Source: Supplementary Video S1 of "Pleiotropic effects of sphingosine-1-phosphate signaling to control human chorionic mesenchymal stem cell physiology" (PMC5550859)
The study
The authors isolate mesenchymal stem cells from the chorionic membrane of human full-term placentae (CMSCs), ask which sphingosine-1-phosphate (S1P) receptors they carry, and test what S1P does to their signalling, growth, survival, differentiation and movement.

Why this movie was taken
It belongs to a pair accompanying the wound-healing (scratch) assay, one of untreated cells (A) and one of S1P-treated cells (B). By file order this should be A, untreated, but no label in the frames confirms it. A confluent CMSC monolayer was scratched with a sterile pipette tip and kept in medium with 0.3% fetal calf serum; the assay lasts 24 h. The view is a single greyscale transmitted-light field with no fluorescent marker described; the dark vertical band is the cell-free scratch, with monolayer on both sides. Illumination is uneven, brighter at upper right in the first frame. There are 51 frames; no clock or scale bar is visible in the frames supplied, and the frame interval is not stated for this movie.

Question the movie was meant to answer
How do the cells at and behind the scratch edges behave over time, and does the width of the gap change?

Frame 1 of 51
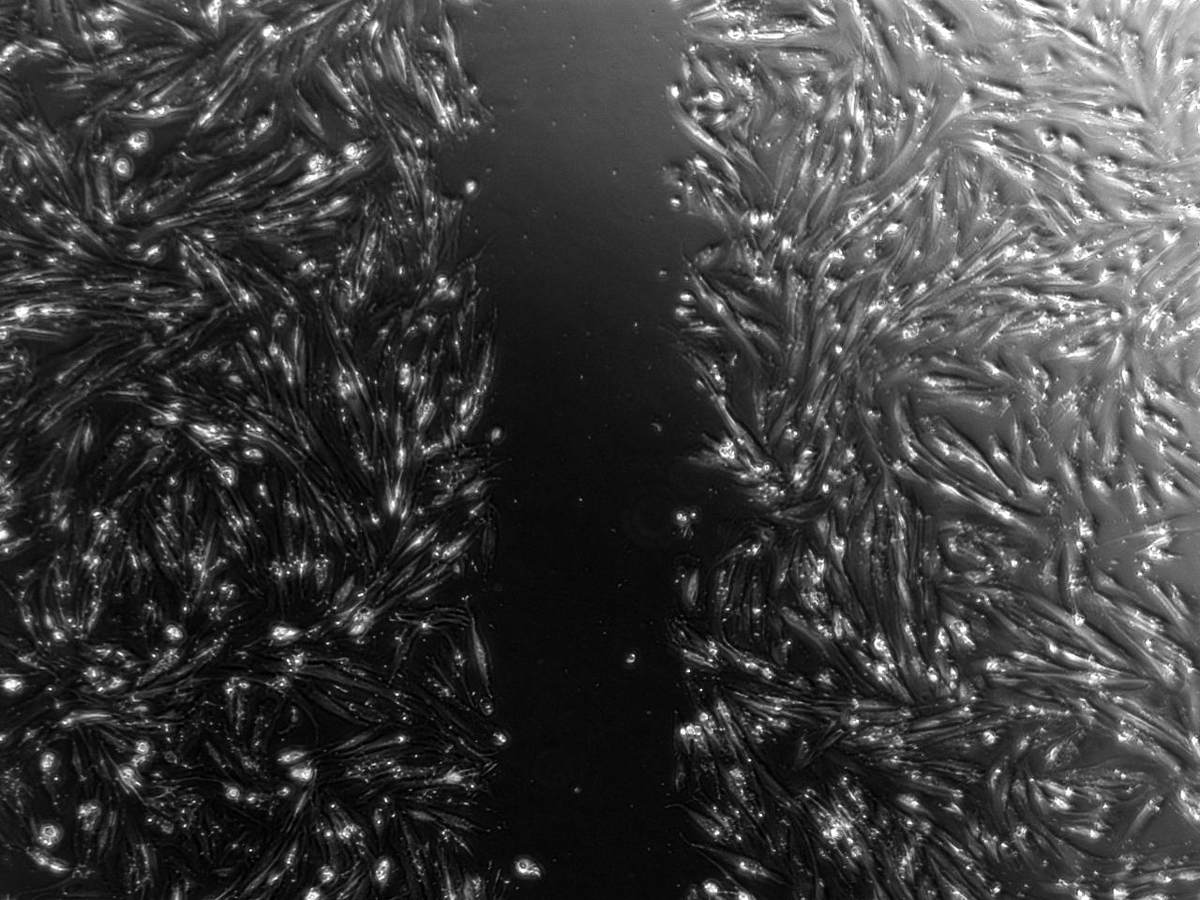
The placental stromal cells here, CMSCs, are spindle-shaped, fibroblast-like migratory cells. In a crowded sheet they align with their neighbours, and this monolayer shows it as swirling bundles of elongated cells running in many directions, with only small bare patches between them. Mesenchymal cells of this kind generally hold each other more loosely than epithelial cells. When a scratch removes their neighbours, edge cells are freed from contact inhibition: Rac-driven actin protrusions reach into the space, new integrin adhesions grip the substrate, and myosin pulls the body and rear along, often cell by cell. S1P can tune this through its G-protein-coupled receptors, with S1PR1 typically favouring Rac and migration and S1PR2 favouring Rho and restraint. The pair of movies tests that balance; this one is probably the untreated baseline. Low serum should limit, though not abolish, proliferation, so closure would mostly report movement.

At this moment the wound looks fresh. The gap is empty of spread cells, and its margins are ragged but roughly parallel. Many edge cells lie along the margin or obliquely to it, so they have not yet polarised collectively into the gap. Bright, rounded cells at the edges and within the sheet could be scratch-damaged, loosely attached or dividing; one frame cannot separate these.

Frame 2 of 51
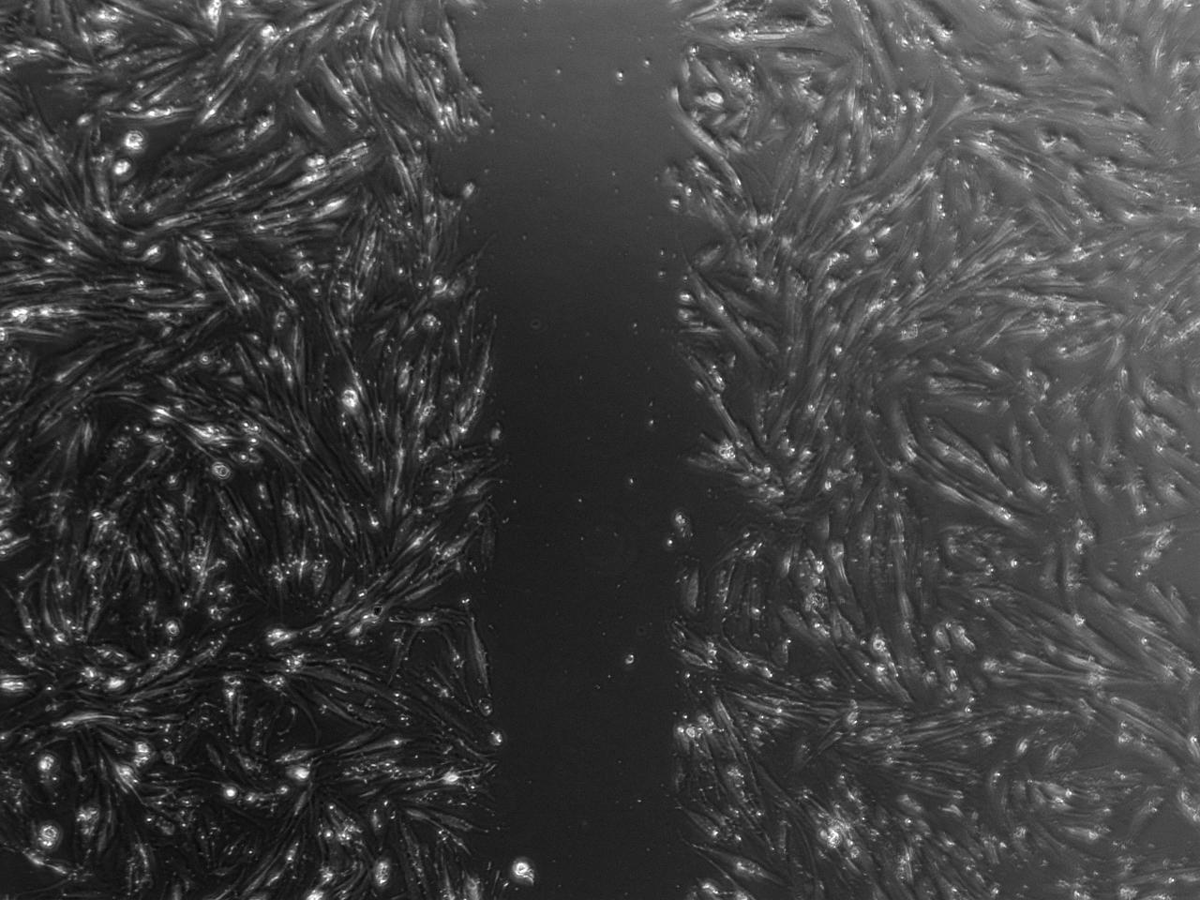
The wound edge is still in its lag phase: over this interval the CMSCs have made small, individual adjustments but no net advance. Both margins keep nearly the same outline, the gap is about as wide as before, and no spread cell has entered it. Behind the edges, the same aligned bundles can be recognised in almost the same places, so the sheet has neither retracted nor begun to stream toward the wound.

A few bright, rounded cells at the margin and within the sheet have become dimmer or less distinct, which could mean they are re-spreading after the scratch, although lighting and focus also changed and the softer, flatter look of the sheet on the brighter side should not be read as cell flattening. Others remain round, including one at the lower wound margin, so they are probably poorly attached or damaged. In other scratch assays, edge cells commonly need time to rebuild adhesions and polarise before migrating; the stillness here fits that, but too short a frame interval would also explain it.

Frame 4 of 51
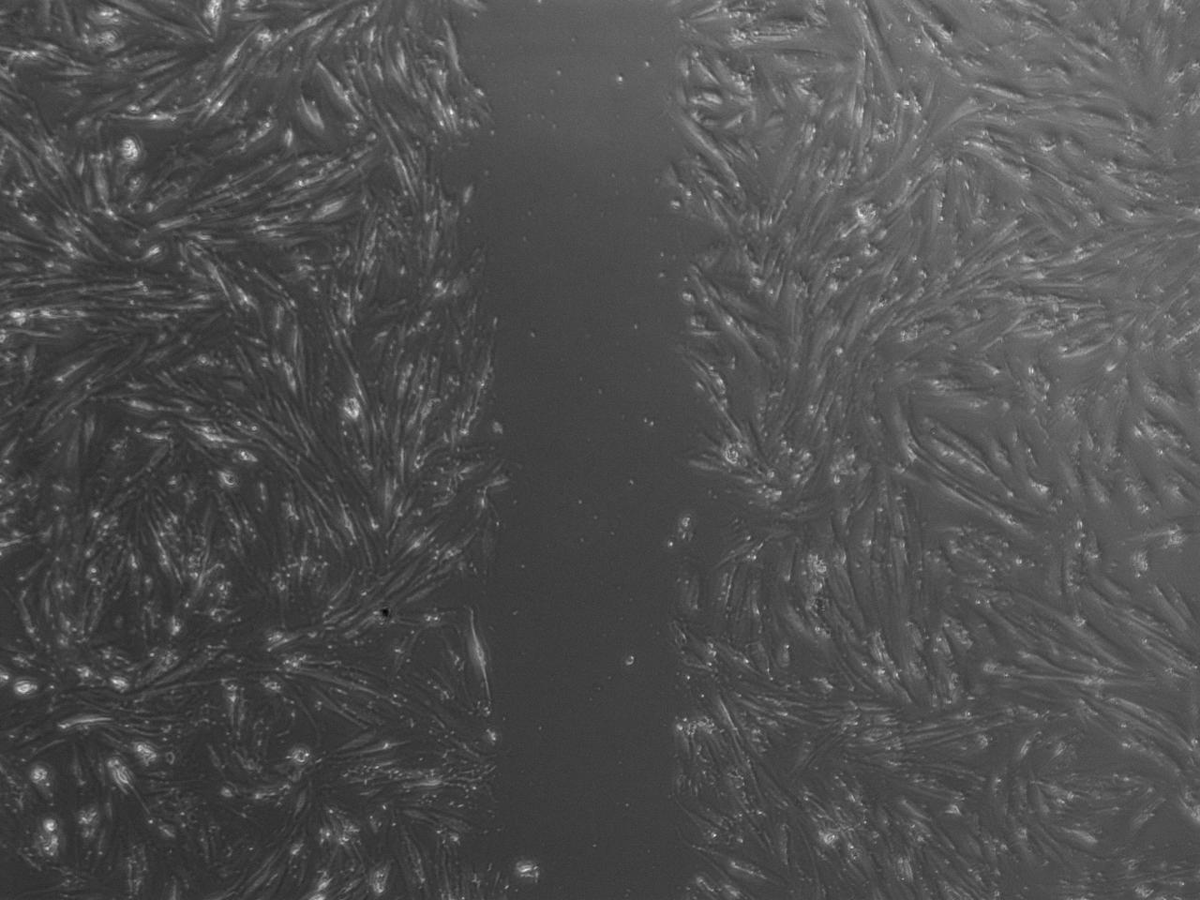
The wound margin is still in its lag phase. CMSCs on both sides keep almost the same outline, and the gap is no narrower and still free of spread cells. At most, a few tips on one margin look slightly more angled toward the space, and the spindle cell beside a bare patch there still lies parallel to the edge, so front-rear polarity is probably not yet organised toward the wound. The bundles behind hold their pattern, which argues against either recoil of the sheet or a coordinated push from the rear.

The clearest change is inside the sheet: one cell well behind the edge first stands out as an elongated, spiky body, then draws into a compact, refractile form. Such retraction requires adhesion release and cortical contraction, as in mitotic rounding or in a detaching or dying cell; daughters or fragments would distinguish them. The two neighbouring round cells deep in the opposite sheet now appear as one irregular body, perhaps because they moved together or one detached. The overall loss of contrast comes from illumination or focus, so dimmer cells need not have spread.

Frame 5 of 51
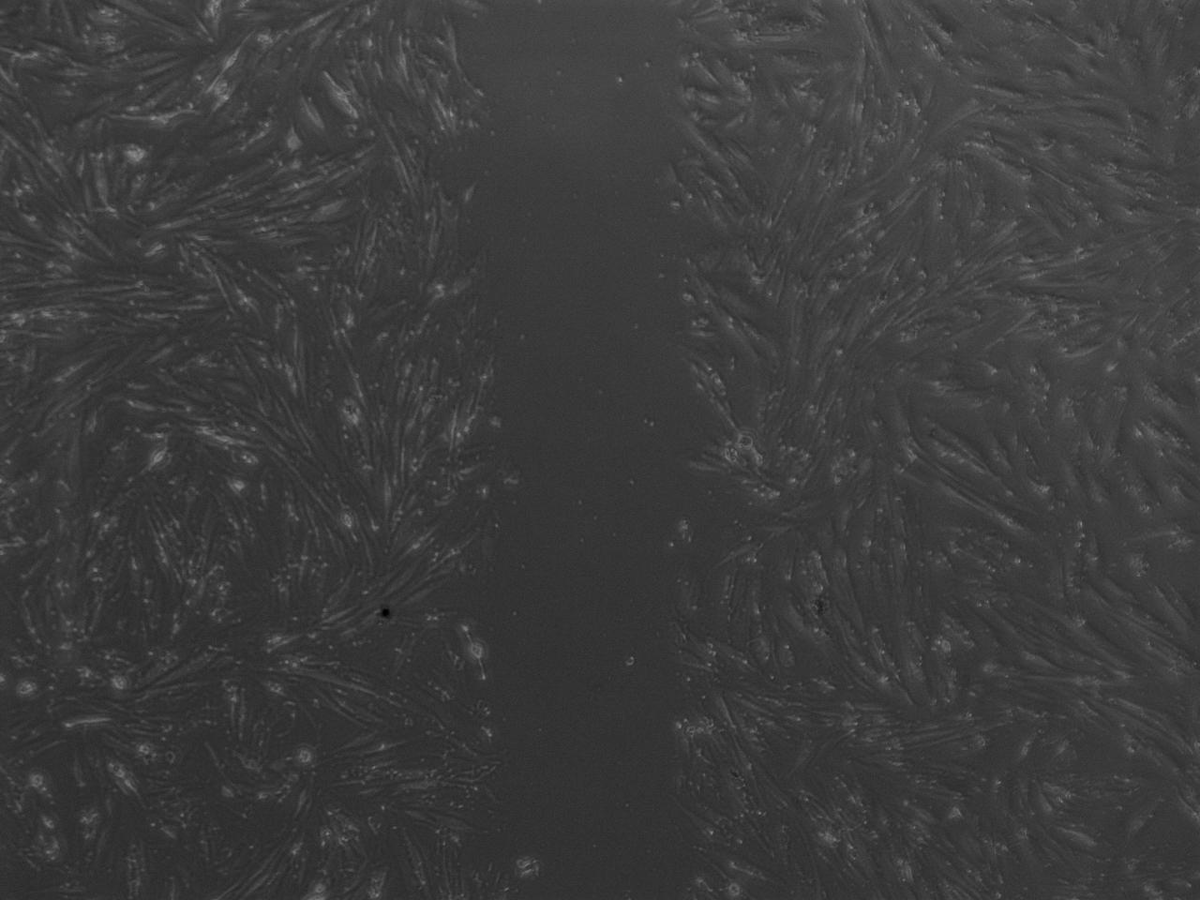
The wound margins are still holding, but single CMSCs are changing shape quickly. The spindle cell beside the bare patch, which had lain along the wound edge, has drawn in both ends and become a compact, bright-rimmed sphere in the same place, still tied down at each end by a fine beaded fibre along its former axis. It has given up most of its adhesions and tightened its cortex rather than migrated. Adherent cells round this way at mitotic entry, when Ect2 activates RhoA (PMC3763371), and often stay tethered by retraction fibres. Rounding after partial loss of adhesion can leave such fibres too (PMC10165398), so two re-spreading daughters would settle it. If the 51 frames span the 24 h assay, the interval is near half an hour, ample for such rounding.

The refractile cell deep in the sheet is gone, with only small granules near its place. It either re-flattened or lifted off; no daughter pair is evident. The round cell at the lower margin remains unspread, so poor viability is increasingly likely. The gap remains open, and the bundles behind it keep their alignment, with no sign of collective advance.

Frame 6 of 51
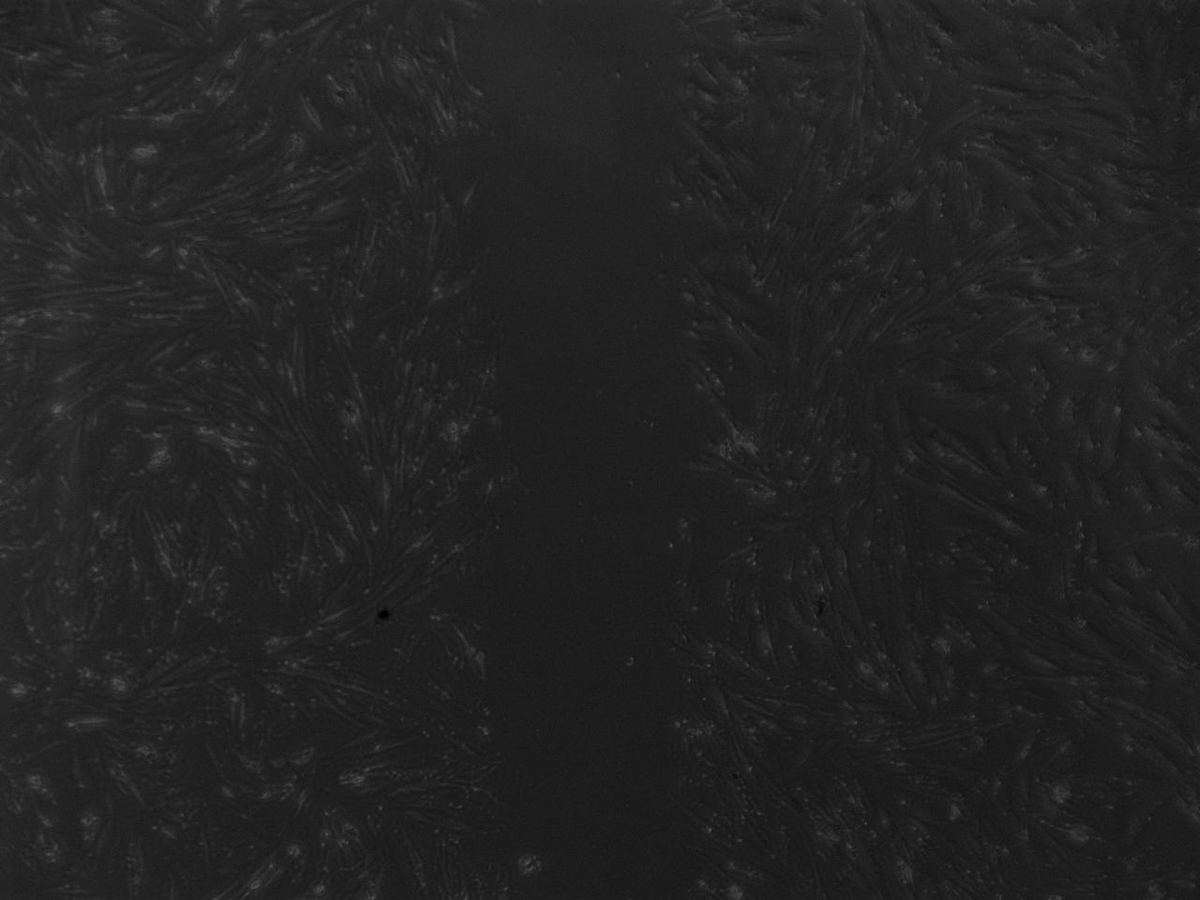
The cell that rounded beside the bare patch has probably divided. Where one sphere sat, two elongated bodies now lie nearly end to end along the margin, on the line of the original spindle. The division axis therefore seems to follow the cell's earlier long axis, as retraction fibres are known to guide in other cells. Detachment or death would not leave two flattening bodies. Two overlapping cells separating is the remaining alternative, and if the pair spreads and moves apart, division becomes the firm reading.

Deeper in the same sheet, a conspicuous round cell has also gone, leaving flatter, irregular bodies close by and a bright elongated one a short distance away. Re-spreading, perhaps after mitosis, is plausible, but their identity cannot be traced across one interval. By contrast, the round cell at the lower wound margin stays unspread.

One small cell on the margin, whose bright body had already shifted slightly outward in the previous frame, now looks branched toward the space, an early protrusion. The gap keeps its width, and the bundles behind it hold their alignment.

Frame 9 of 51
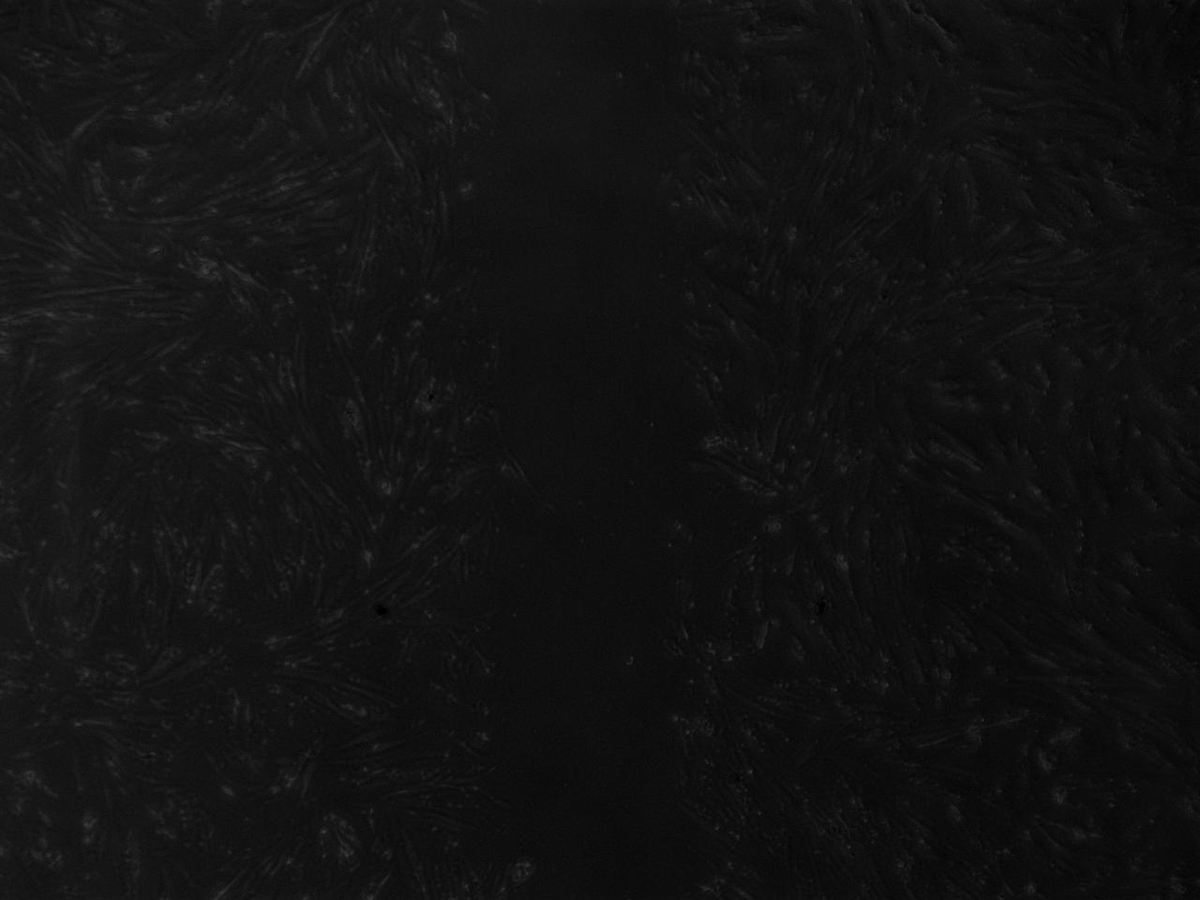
The wound edge is beginning to leave its lag phase, one cell at a time. The small branched cell noted earlier has sent a thin process out from the margin, and it lengthens over successive frames until its tip lies clearly within the gap. Such steady extension suggests that the cell has polarised, probably with Rac-driven actin growth at the tip and new integrin adhesions holding each gain. Its neighbours stay near the old edge and the bundles behind keep their pattern, so this is an individual mesenchymal excursion and the gap as a whole is hardly narrower.

Lower on the same margin, the two bodies left by the rounded cell at the bare patch are now separate: one flattens behind, while the other, a tapered cell, sits at the edge. Rounding, splitting and re-spreading in this order make mitosis the best reading, so some CMSCs still cycle in low serum and one daughter is placed at the wound edge. Elsewhere in that sheet, a little behind the edge, different cells round up.

In the opposite sheet, two adjacent round cells appear briefly, then give way to a more elongated body. They could be daughters re-spreading, but no parent division was resolved.

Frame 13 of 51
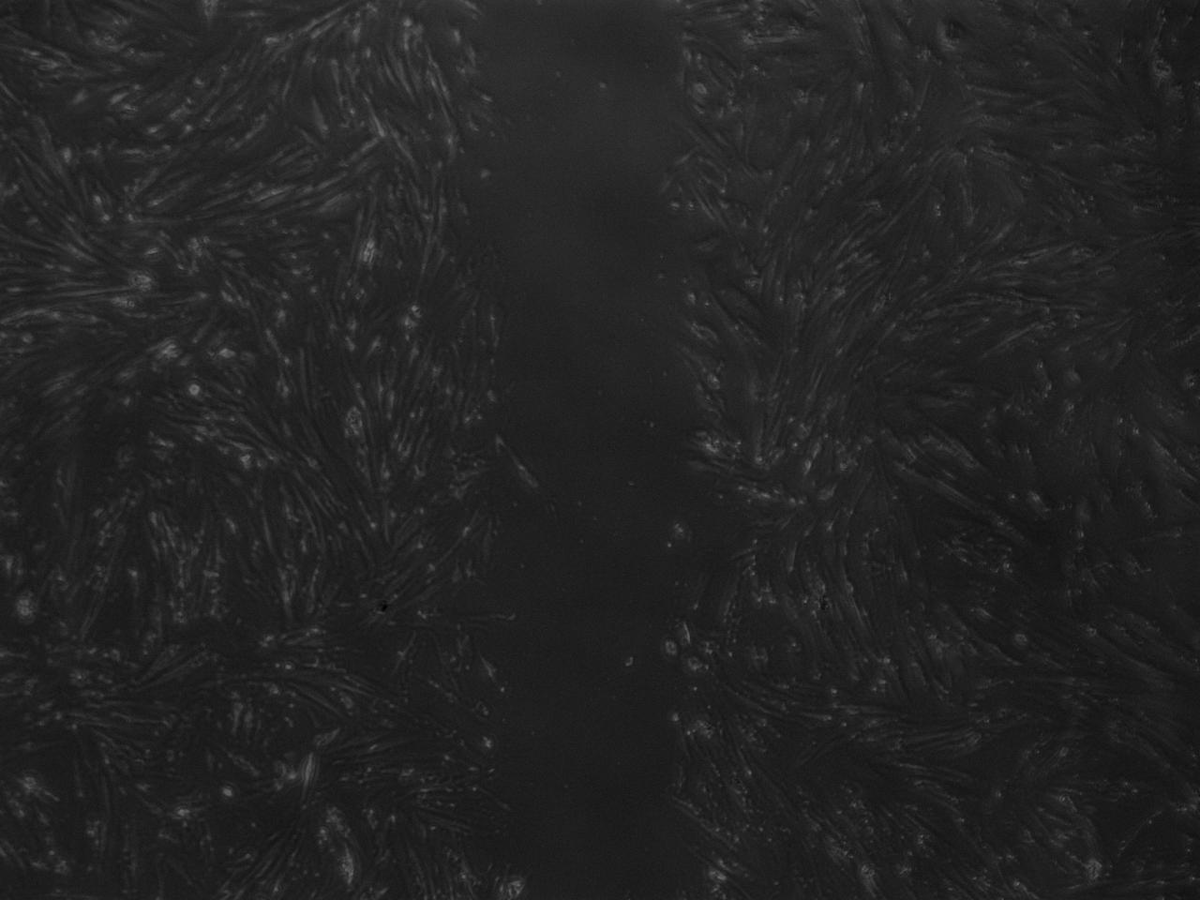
The pioneer CMSC at the wound edge seems to be moving from protrusion to translocation. Its thin process has stopped lengthening, and a thicker, brighter spindle now lies along the same path, mostly beyond the old margin. Probably the tip adhesions held while myosin drew the body forward, the second half of the mesenchymal step. Partial retraction of the process is the alternative, since the tip has not gained ground. Lower on that margin a neighbour now points a fine process toward the gap, but the gap is still about as wide and the bundles behind are not streaming, so migration remains individual.

Deeper in that sheet, a cell rounded up abruptly, became smaller and irregular, then lost its compact form. That fits a quick division and re-spreading, though I cannot resolve daughters. Across the gap, a small cluster of round cells now sits at the lower margin; division, weak adhesion or injury could each explain it. The sheet's general brightening is illumination, not a cell response.

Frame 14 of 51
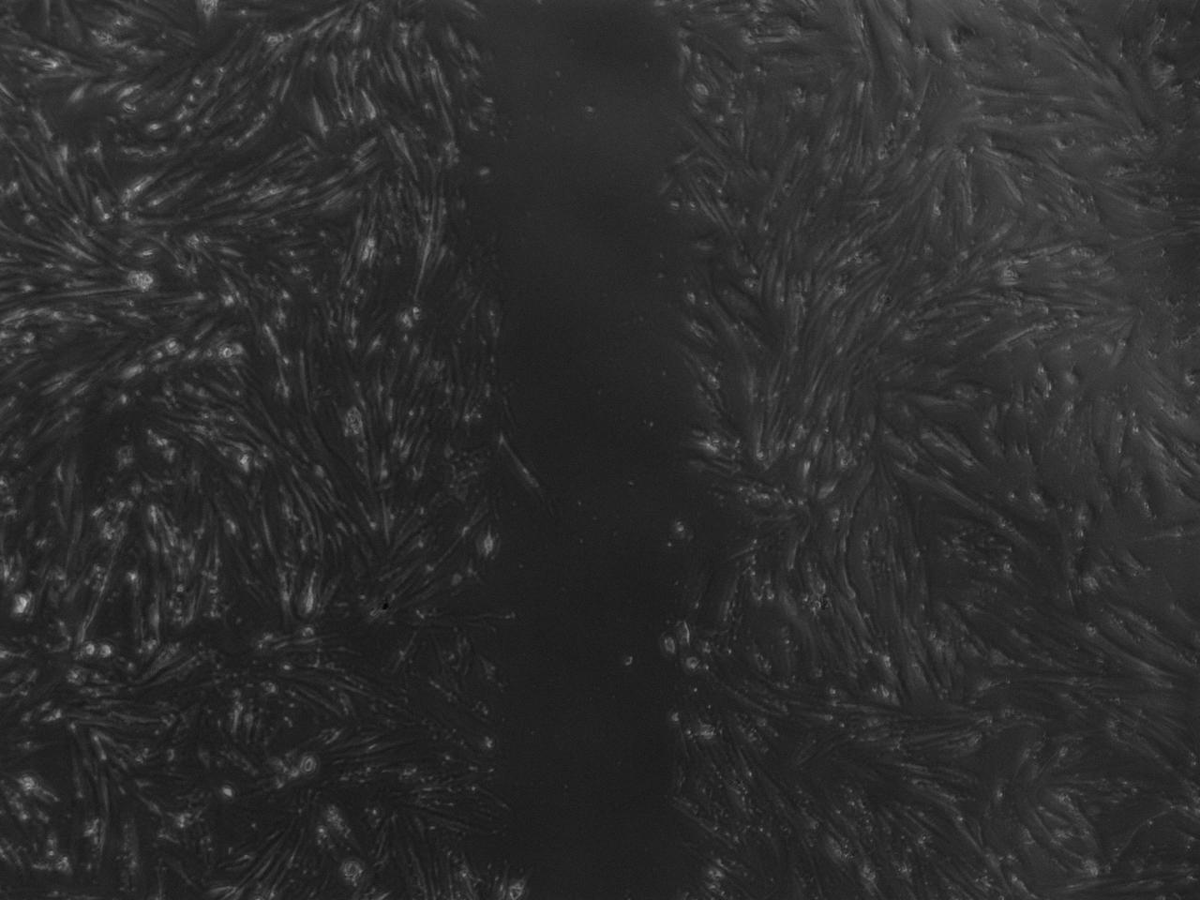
The pioneer CMSC is holding its stretched shape in the gap, with its body almost where it was one interval ago. It looks slightly slimmer, its faint forked tip still ahead of it and a bright rear end still beside the old margin. Front and rear adhesions are probably both engaged, so tension is building along the cell before the next step; one interval is too short to tell a pause from a stall. The lower neighbour's fine process has not clearly lengthened, and the gap is about as wide as before. Just below the pioneer, another margin cell has abruptly become a bright, compact body, from mitotic entry or loosened adhesion.

Behind the edges, shape changes continue cell by cell. Deep in the pioneer's sheet, two similar round cells now sit side by side where no such pair stood out, probably new daughters, though the parent's division fell between frames. Lower in that sheet a bright elongated body has become rounder, and across the gap a compact refractile cell appears within an aligned bundle. Either could be entering mitosis or losing adhesion. The bundles keep their alignment, so local rounding has not become streaming toward the wound.

